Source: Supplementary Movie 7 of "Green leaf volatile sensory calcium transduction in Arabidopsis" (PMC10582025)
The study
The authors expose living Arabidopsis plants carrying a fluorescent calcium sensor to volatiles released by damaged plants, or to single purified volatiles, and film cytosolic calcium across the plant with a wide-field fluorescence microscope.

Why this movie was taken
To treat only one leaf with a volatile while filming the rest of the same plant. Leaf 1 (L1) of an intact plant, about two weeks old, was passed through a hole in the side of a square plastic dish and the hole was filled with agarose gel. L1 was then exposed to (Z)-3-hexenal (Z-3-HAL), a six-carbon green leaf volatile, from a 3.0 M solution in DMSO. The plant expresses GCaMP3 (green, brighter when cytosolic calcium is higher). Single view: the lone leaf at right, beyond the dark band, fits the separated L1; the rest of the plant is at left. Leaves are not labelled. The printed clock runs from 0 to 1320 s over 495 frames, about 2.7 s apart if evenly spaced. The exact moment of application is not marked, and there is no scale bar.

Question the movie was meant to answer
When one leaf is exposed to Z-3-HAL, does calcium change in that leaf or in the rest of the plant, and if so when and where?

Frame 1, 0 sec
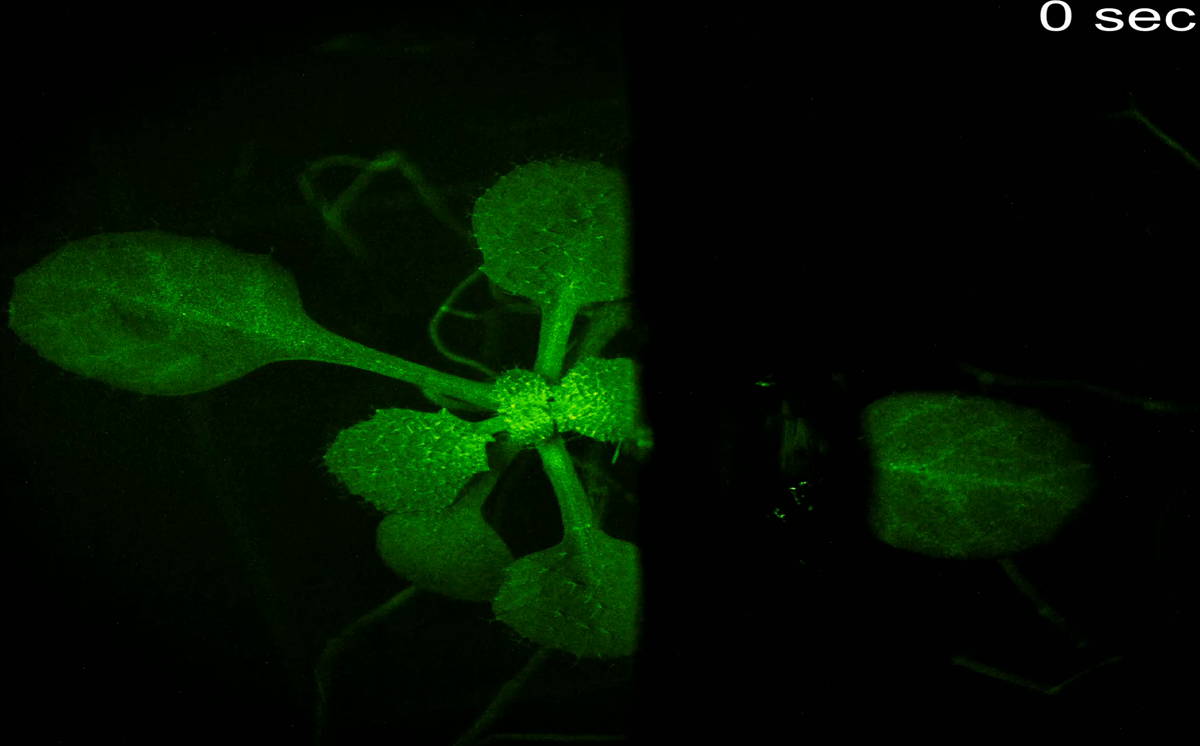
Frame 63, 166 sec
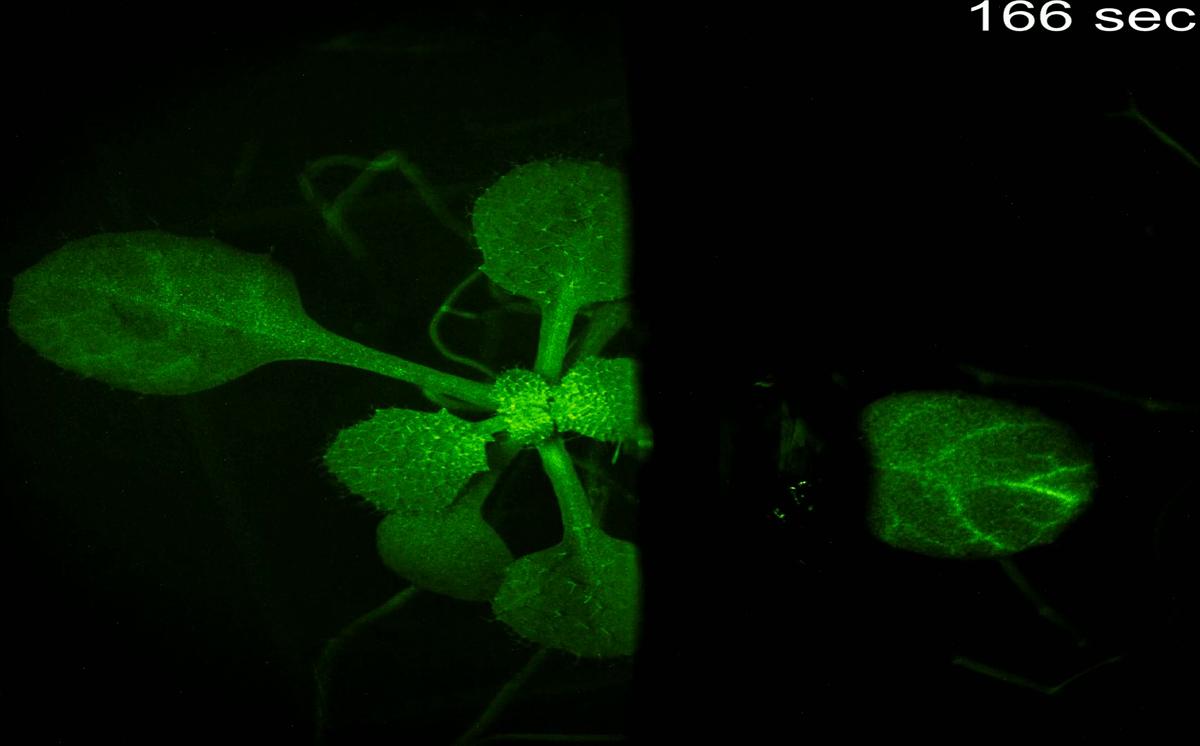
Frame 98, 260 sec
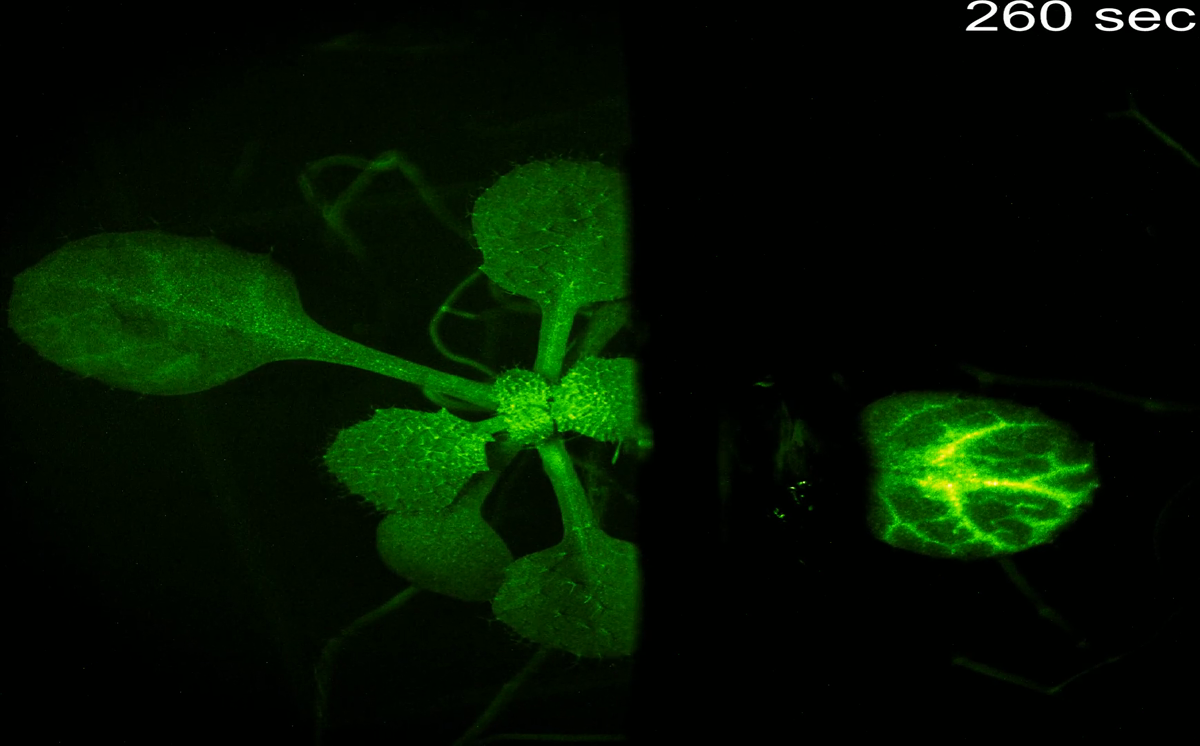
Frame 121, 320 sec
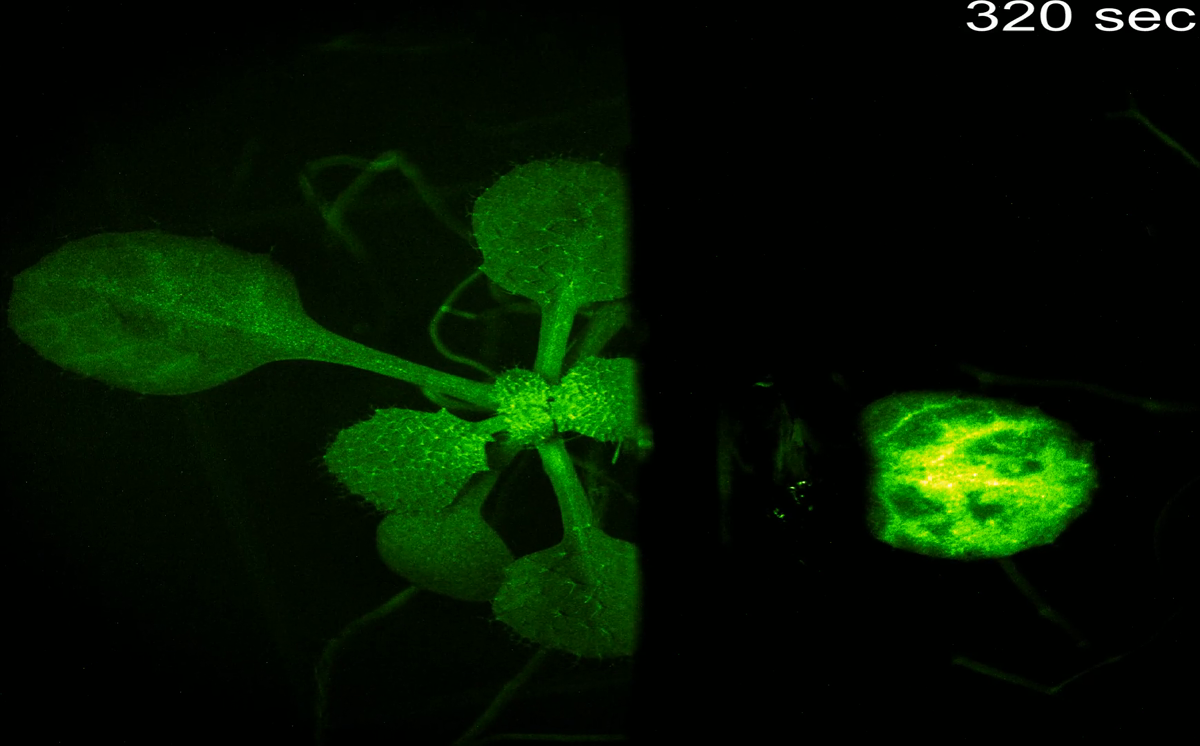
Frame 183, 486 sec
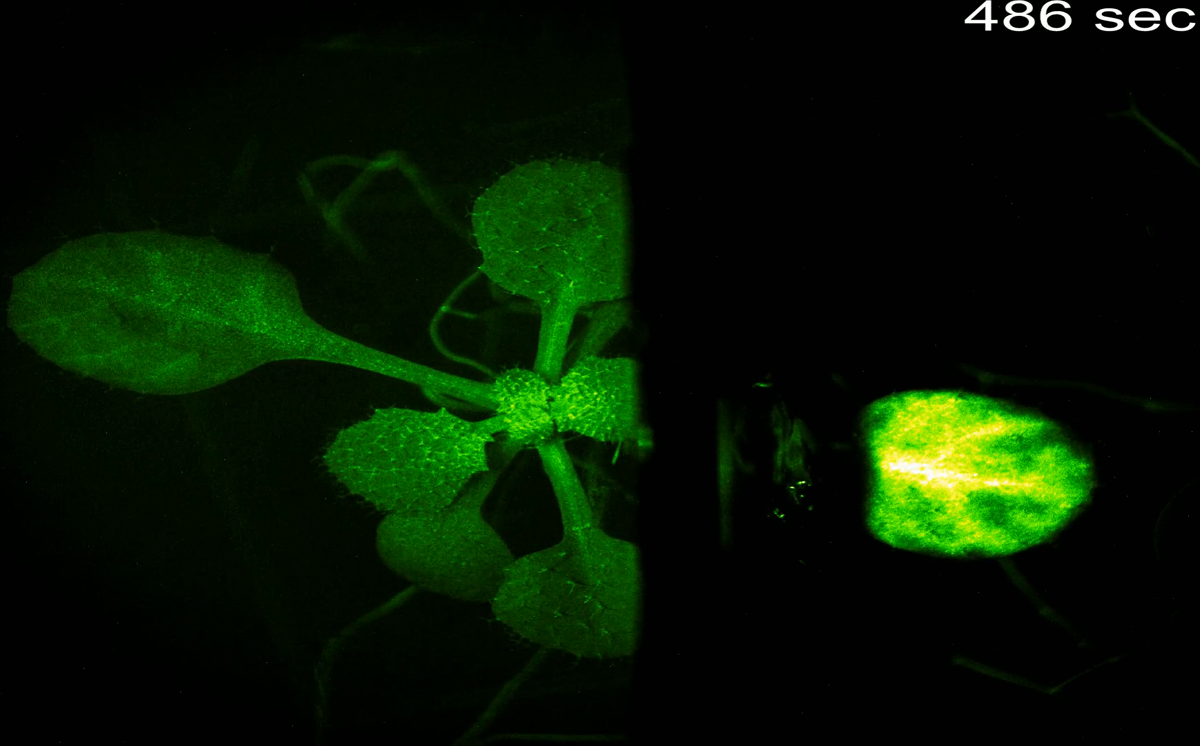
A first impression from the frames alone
The vein response starts at several separate distal and marginal sites and converges inward. At 150-186 s the tip fork and side veins toward the margins are bright, while the midrib between the fork and the side-vein junction is still comparatively dim. The gaps then close toward the junction by about 224-260 s. One front running down the midrib would not light side-vein outer parts ahead of the midrib they join. Arabidopsis veins end near the tip and marginal teeth at hydathodes, whose pores do not close fully, so volatile entry there is a plausible but untested explanation. Thin marginal tissue or earlier vapour arrival at the edges would also fit.

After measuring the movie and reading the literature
Vapour-exposed leaf veins light up piecemeal
In one Arabidopsis leaf exposed to a leaf-damage vapour, calcium rises first at the edge facing the source and sweeps down the midrib, while two other vein stretches light up separately ahead of it; where exactly they start, and whether the vapour enters there, is not established.

What is untested comes first: nothing here seals the margin, maps stomata or shows where vapour entered, so the cause is inferred. The movie is one leaf of one plant.

The treated leaf first brightens at its tip and source-facing edge, then along its veins, before the blade fills in. The first reader saw several distal and marginal starting sites converging inward. Inward convergence is real, several starting sites are supported, but a marginal or hydathode origin is not shown.

Early frames are still and unsaturated. The midrib carries one orderly front, frame 48 at the tip, 80 at the junction, 124 near the base. The lower side vein, the most conspicuous case, does run outside-in ahead of the midrib it joins (54 to 67, junction 75), but the source-facing margin links it to the tip and its lead is only 3 to 7 frames. It may be the same front travelling around the edge; leaf veins can be joined in loops.

Two of four candidate sites pass as separate even when any leaf pixel may serve as a path, and in odd and even frames alike: the upper side vein (12-13 frames, about 32-35 s) and a basal vein (7-20 frames). The basal one starts about 21 px inside the margin, with its marginal end later at all thresholds. The upper one moves with threshold: mid-vein at a high threshold, farther out at a lower one. A small distal-margin patch is weak.

Other movies are mixed. A vascular reporter shows several vein pieces starting separately, two near the edge and two farther in, but without a half-data control and with the upper edge cropped. Mesophyll patches are mostly but not only mid-blade. Two exposures show mainly a broad source-side front. Distance from the source side predicts onset best in three of four movies; in the fourth, the margin term is larger but the fit is poor.

The source paper's account, entry through stomata with ABA delaying the response except in slac1 and ost1, would accommodate this, and the one wild-type ABA leaf pictured keeps signal at tip and midrib, not in a marginal ring (by eye). An edge effect remains a serious rival and hydathodes a weaker one.

The paper pictures lit veins but plots only whole regions or tip, mid and base; the passages read mention no separate origins. Later work describes a midvein response, wound work vascular waves. What is left is a modest timing detail.

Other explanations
1) Edge effect (earlier vapour arrival or faster penetration at a thin margin): 25%, and a likely contributor. For: proximal midrib lags the flanks in Movies 5, 6 and 10; onset correlates with margin distance after source distance in 4 of 4 movies (0.30, 0.30, 0.34, 0.19); two Movie 10 sites near the edge. Against: little variance added in 3 of 4; basal origin interior.
2) Hydathode entry at tip and teeth: 12%. For: tip and source-facing edge earliest; weak distal-margin patch; near-edge sites in Movie 10; pores said to stay open (established knowledge). Against: basal vein's marginal end is late; the single pictured WT+ABA leaf shows remaining signal at tip and midrib, no marginal ring (one image, by eye). The tip signal itself is compatible with a tip hydathode. Teeth could not be located in the pixels.
3) One wave from the tip travelling round the marginal vein loop, then inward: 10% as the whole account. For: accounts for the lower side vein. Against: upper and basal leads of 12-13 and 7-20 frames with any leaf pixel allowed as path.
4) Optical artefact (dim or defocused stretches, display scaling): 3%. Against: per-pixel normalisation, three thresholds, odd/even split, no drift.

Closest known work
PMC10582025 (opened; source, nearest): same data, stomatal entry, tip-to-base order; pictures lit veins. Left as new: the onset order, with separately starting vein stretches in this leaf.
PMC13323021 (opened, passages): Arabidopsis GCaMP3 receivers of insect-damage volatiles; calcium rises mainly along the midvein and extends toward the tip, dependent on GLR3.3/3.6. Same: vascular calcium response to volatiles. Differs: no separate segments converging.
PMC9586480 (opened, passages): vascular calcium waves carried by diffusion and bulk flow of amino acids from a wound. Same: vein-guided fronts. Differs: starts from a wound, no volatile.
PMC12233906 (abstract only): hydathodes as bacterial entry points; no volatiles or calcium.
PMC13732224 (abstract only): rapid volatile sensing in maize; no origin map seen.

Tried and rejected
Low-threshold onset maps (dF/F>0.3) mix in a weak blade-wide rise. The first Movie 10 leaf mask failed and was replaced. Basins at the petiole-side blade edge (x<30) were discarded as edge pixels, and further low-threshold basins along the upper margin (y 15-19) were treated as noise; that choice could hide weak marginal origins. In Movie 9 the largest area had already merged by frame 21. My first draft called both extra origins interior; the threshold dependence of the upper one does not support that. Not run: odd/even control in Movie 10, basin test in Movies 5, 6 and 3, quantification of the ABA figure. Application time and scale are unknown, so no speeds are given.

